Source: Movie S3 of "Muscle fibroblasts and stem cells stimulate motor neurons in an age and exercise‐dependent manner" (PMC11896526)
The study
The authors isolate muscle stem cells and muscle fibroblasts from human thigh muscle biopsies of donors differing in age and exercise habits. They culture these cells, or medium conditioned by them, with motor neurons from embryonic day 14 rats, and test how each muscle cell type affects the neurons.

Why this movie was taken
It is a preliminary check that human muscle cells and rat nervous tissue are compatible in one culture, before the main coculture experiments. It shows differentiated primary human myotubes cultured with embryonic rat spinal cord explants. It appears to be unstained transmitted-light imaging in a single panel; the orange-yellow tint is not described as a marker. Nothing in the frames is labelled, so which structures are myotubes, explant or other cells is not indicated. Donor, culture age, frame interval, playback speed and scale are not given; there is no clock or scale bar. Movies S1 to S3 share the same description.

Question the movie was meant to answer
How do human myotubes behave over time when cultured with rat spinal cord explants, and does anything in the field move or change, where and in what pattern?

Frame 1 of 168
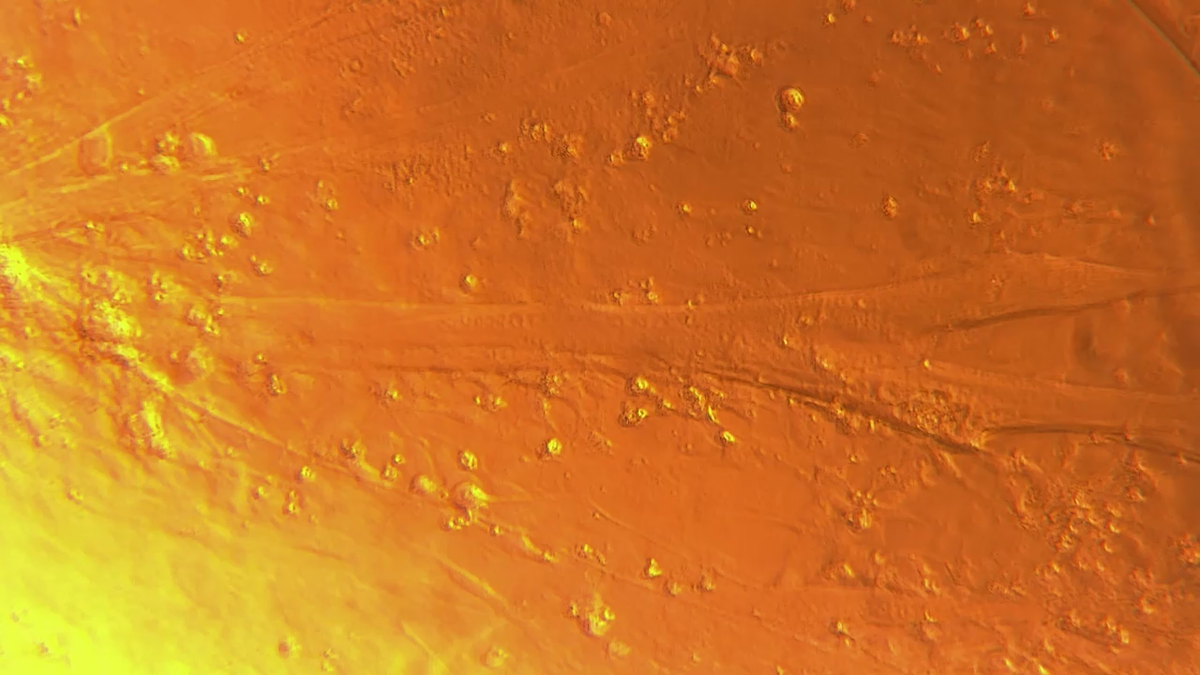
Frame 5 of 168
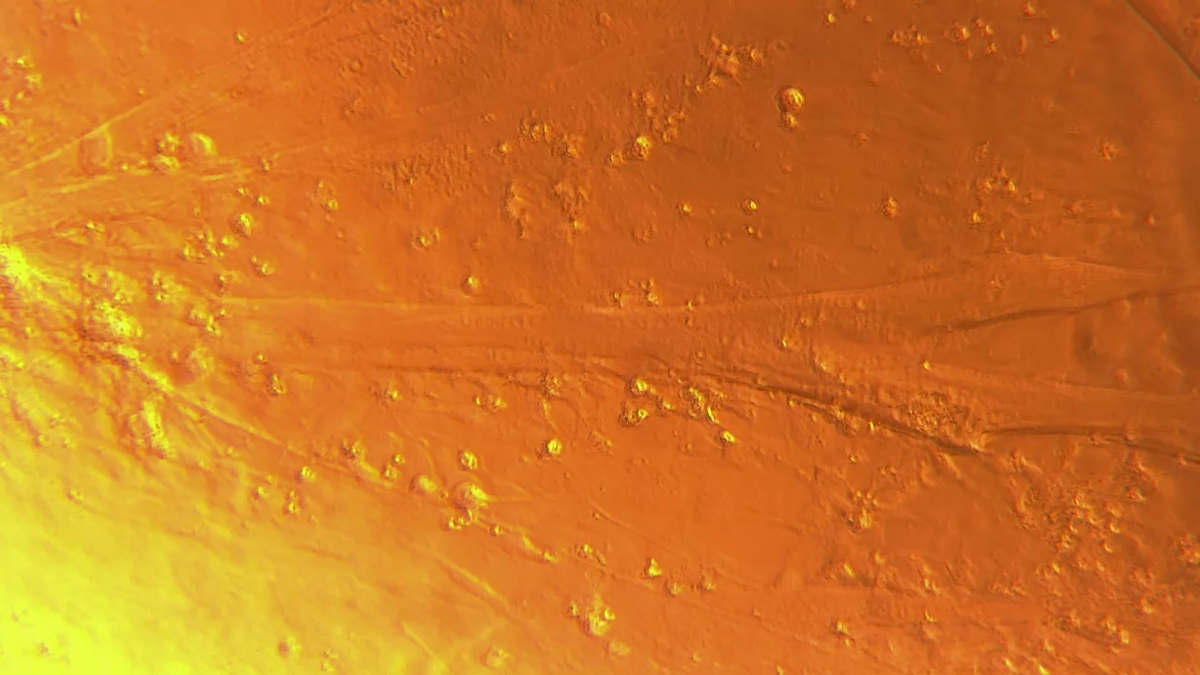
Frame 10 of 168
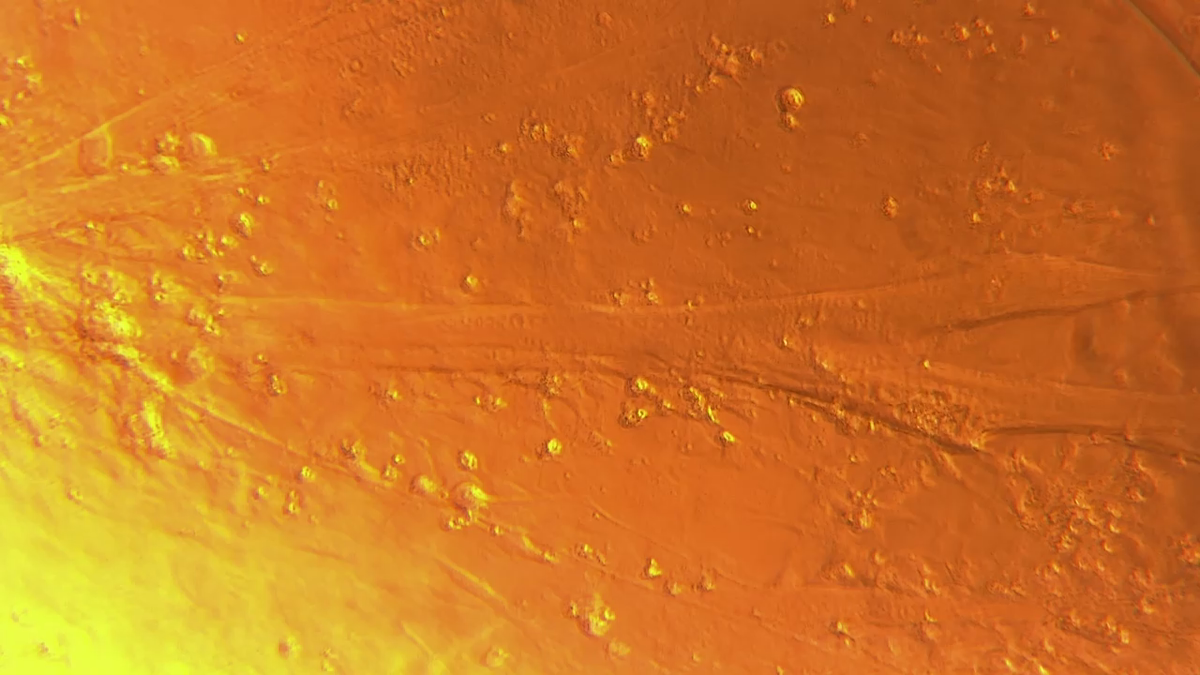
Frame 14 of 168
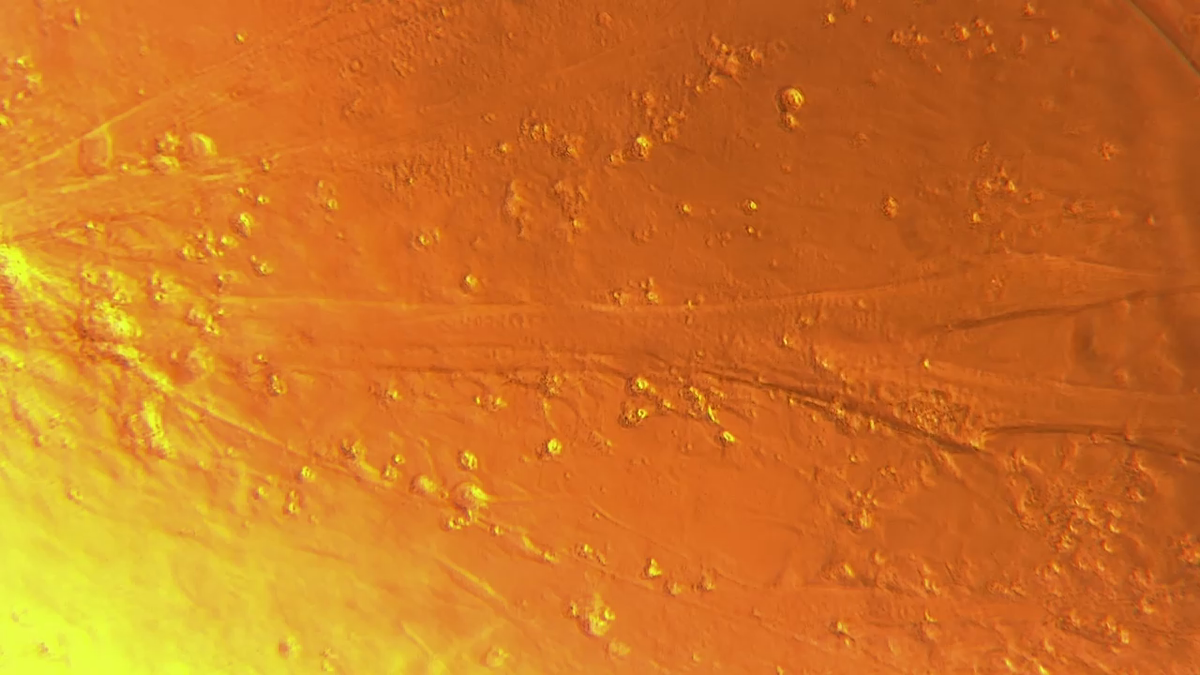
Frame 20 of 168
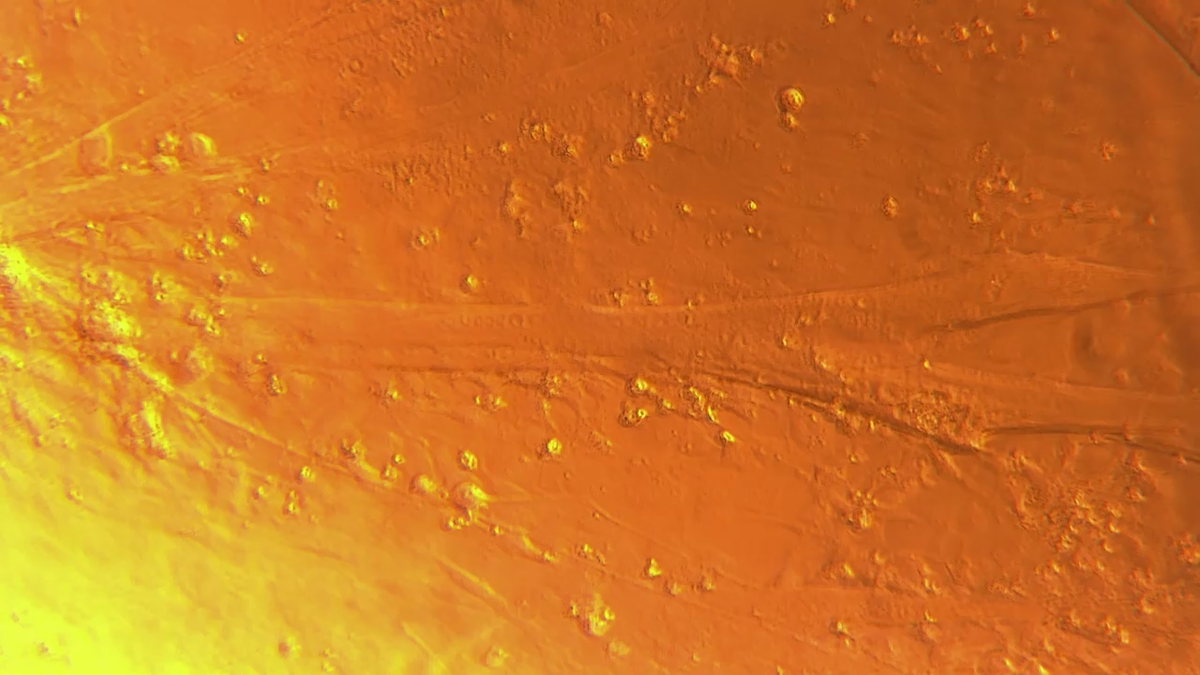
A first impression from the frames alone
The muscle beats with pacemaker-like regularity, perhaps more even than spontaneous cord bursting would give. Seen: ten abrupt onsets near frames 2, 20, 38, 57, 75, 92, 109, 127, 145 and 164. All nine intervals are 17 to 19 frames, and the kymograph shows the same repeated steps. The spread is about the one-frame accuracy of onset timing, so true jitter may be smaller. Known: embryonic cord cultures burst spontaneously, often with variable intervals, and human myotubes usually need nerve or electrical drive to contract. Inference: the driver behaves like an oscillator. It could be a rhythmic cord circuit, one tonically firing motor neuron, or an intrinsic membrane or calcium oscillator in the myotube. The regularity alone does not favour nerve drive and slightly strengthens the myogenic alternative. The described setup explains contraction but not this precision.

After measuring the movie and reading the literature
Nerve-cultured human muscle beats like a metronome
In one of three films, human muscle grown with rat spinal cord contracts ten times at almost equal intervals (about 4% variation), while the other two films are irregular; what sets this beat was not tested, although nerve drive is the likeliest source.

The tests that would decide what drives this beat (receptor block, myotube-only film, joint calcium recording) are not in these files. The one available test, repetition, went against generality: regular beating is seen in 1 of 3 movies.

In that movie a forked muscle strap in a culture of human myotubes and rat embryonic spinal cord contracts ten times in 168 frames. Nine intervals run from 16.9 to 19.0 frames, mean 17.95, coefficient of variation 0.037. Five sites agree on each interval to about 0.07 frame, so the remaining scatter is real; the first reader's idea that it is mostly timing error is wrong. Background does not beat, cycles are not copies, and the compression grid has another period. The observation stands for this field and these ten beats.

The sister films contract irregularly: S2 at intervals of 46, 38, 24 and 17 frames, S1 in about four scattered events. S2 ends near the S3 interval, a hint that the drive varies in rate, but frame rates are unknown and the samples tiny.

What sets the beat is inference. The first reader thought that regularity slightly favours a muscle-intrinsic rhythm. Literature exists on both sides. With mouse muscle on rat cord, rhythmic twitching is intrinsic and curare-resistant and innervated fibres are arrhythmic, which goes against my reading. But human myotubes usually stay quiet without nerve, their contractions in this model stop with receptor blockers, and the source states contraction only with explants, without showing that control. Cord-driven muscle also becomes more regular under glutamate. Regularity alone therefore does not identify the driver.

A straight-edged structure at the top right corner beats with the strap 10 of 10 times, half a frame ahead in 9 of 10, and relaxes earlier, while tissue between hardly moves. This fits shared drive, but also mechanical coupling if the two join outside the frame. Against using it strongly, the left end of the strap itself relaxes early too.

I put nerve drive at about 65%, an intrinsic oscillator at 22%, coupling or other cells at 11%, pacing or editing at 2%. The paper reports synchronous contraction; I found no timing measurement. The nearest work already describes continuous, systematic contraction in a rat-human co-culture. What is added is one number from one film and its contrast with two others: a new case of a known kind. A curare test during a regular spell, filmed with a clock and the corner structure in view, would decide it.

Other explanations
(1) Intrinsic myotube oscillator, about 22%. For: with mouse muscle on rat cord, aneural fibres twitch rhythmically with curare-resistant firing and innervated fibres are arrhythmic; by that rule S3 would look myogenic and S1/S2 neural. Against: mouse, not human; cultured human myotubes usually do not contract without nerve; source statement of contraction only with explant, for which no data or film are shown. (2) Mechanical or electrical coupling to another oscillator, including contaminating rat muscle or heart tissue, about 11%. For: cells unlabelled, nearly constant lead between structures. Against: no positive evidence for such cells; tissue between the strap and the corner hardly moves in the displacement map. (3) External pacing, vibration or edited loop, about 2%. Against: static background, varying intervals, continuing drift; no stimulation described in the parts read.

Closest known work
Nearest: PMC7599749 (opened, passages): human myoblast line with rat cord explants; by day 7 'continuously in a systematic pattern', baseline about 1.2 Hz, stopped by bungarotoxin; arrhythmic contractions with altered explants. Same kind of behaviour; left as new are only an interval CV (0.037, one film), its contrast with two sister films, and the corner structure's lead. PMC6151842 (opened, passages): review of primary human muscle with rat cord; nerve-dependent contractions, contracting units; rat-rat rhythmic bundle contractions after strychnine/bicuculline. PMC4958317 (opened, passages): rat cord with mouse muscle; rhythmic is aneural and curare-resistant, arrhythmic is innervated; the opposite prediction. PMC7190368 (opened, passages): rat cord on C2C12-based muscle; variable at baseline, variance 10.67% of baseline with glutamate. PMC7198714 (opened, passages): embryonic rodent cord slices; bursts 1-20 per minute, irregular intrinsic spiking. PMC7909653 (opened, passages): human-rat model with a contraction video, no interval analysis in passages read. PMC8087923 and PMC4672046 were opened, with no match to my search words.

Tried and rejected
Codec grid as source: rejected, period 10 versus 18 frames. Loop: rejected. Stage or focus vibration: rejected, background static. 'True jitter may be smaller than measured': rejected, sites agree to 0.07 frame. Independent irregular intervals looking regular by luck: 0 of 100,000 draws at CV 0.2, P about 0.002 at CV 0.1; this does not cover a driver that switches between regular and irregular spells, which 10 beats cannot exclude. Corner structure as proof of shared nerve drive: not accepted. Its lead is nearly constant and absent in beat 1, at 20% height it varies 0.24-0.76 frame, and parts of the strap also differ in relaxation time. Its larger motion (2.9 px) was measured by a different method across an edge only, so it is not compared with the strap. First tracking script failed on a library argument and was replaced.

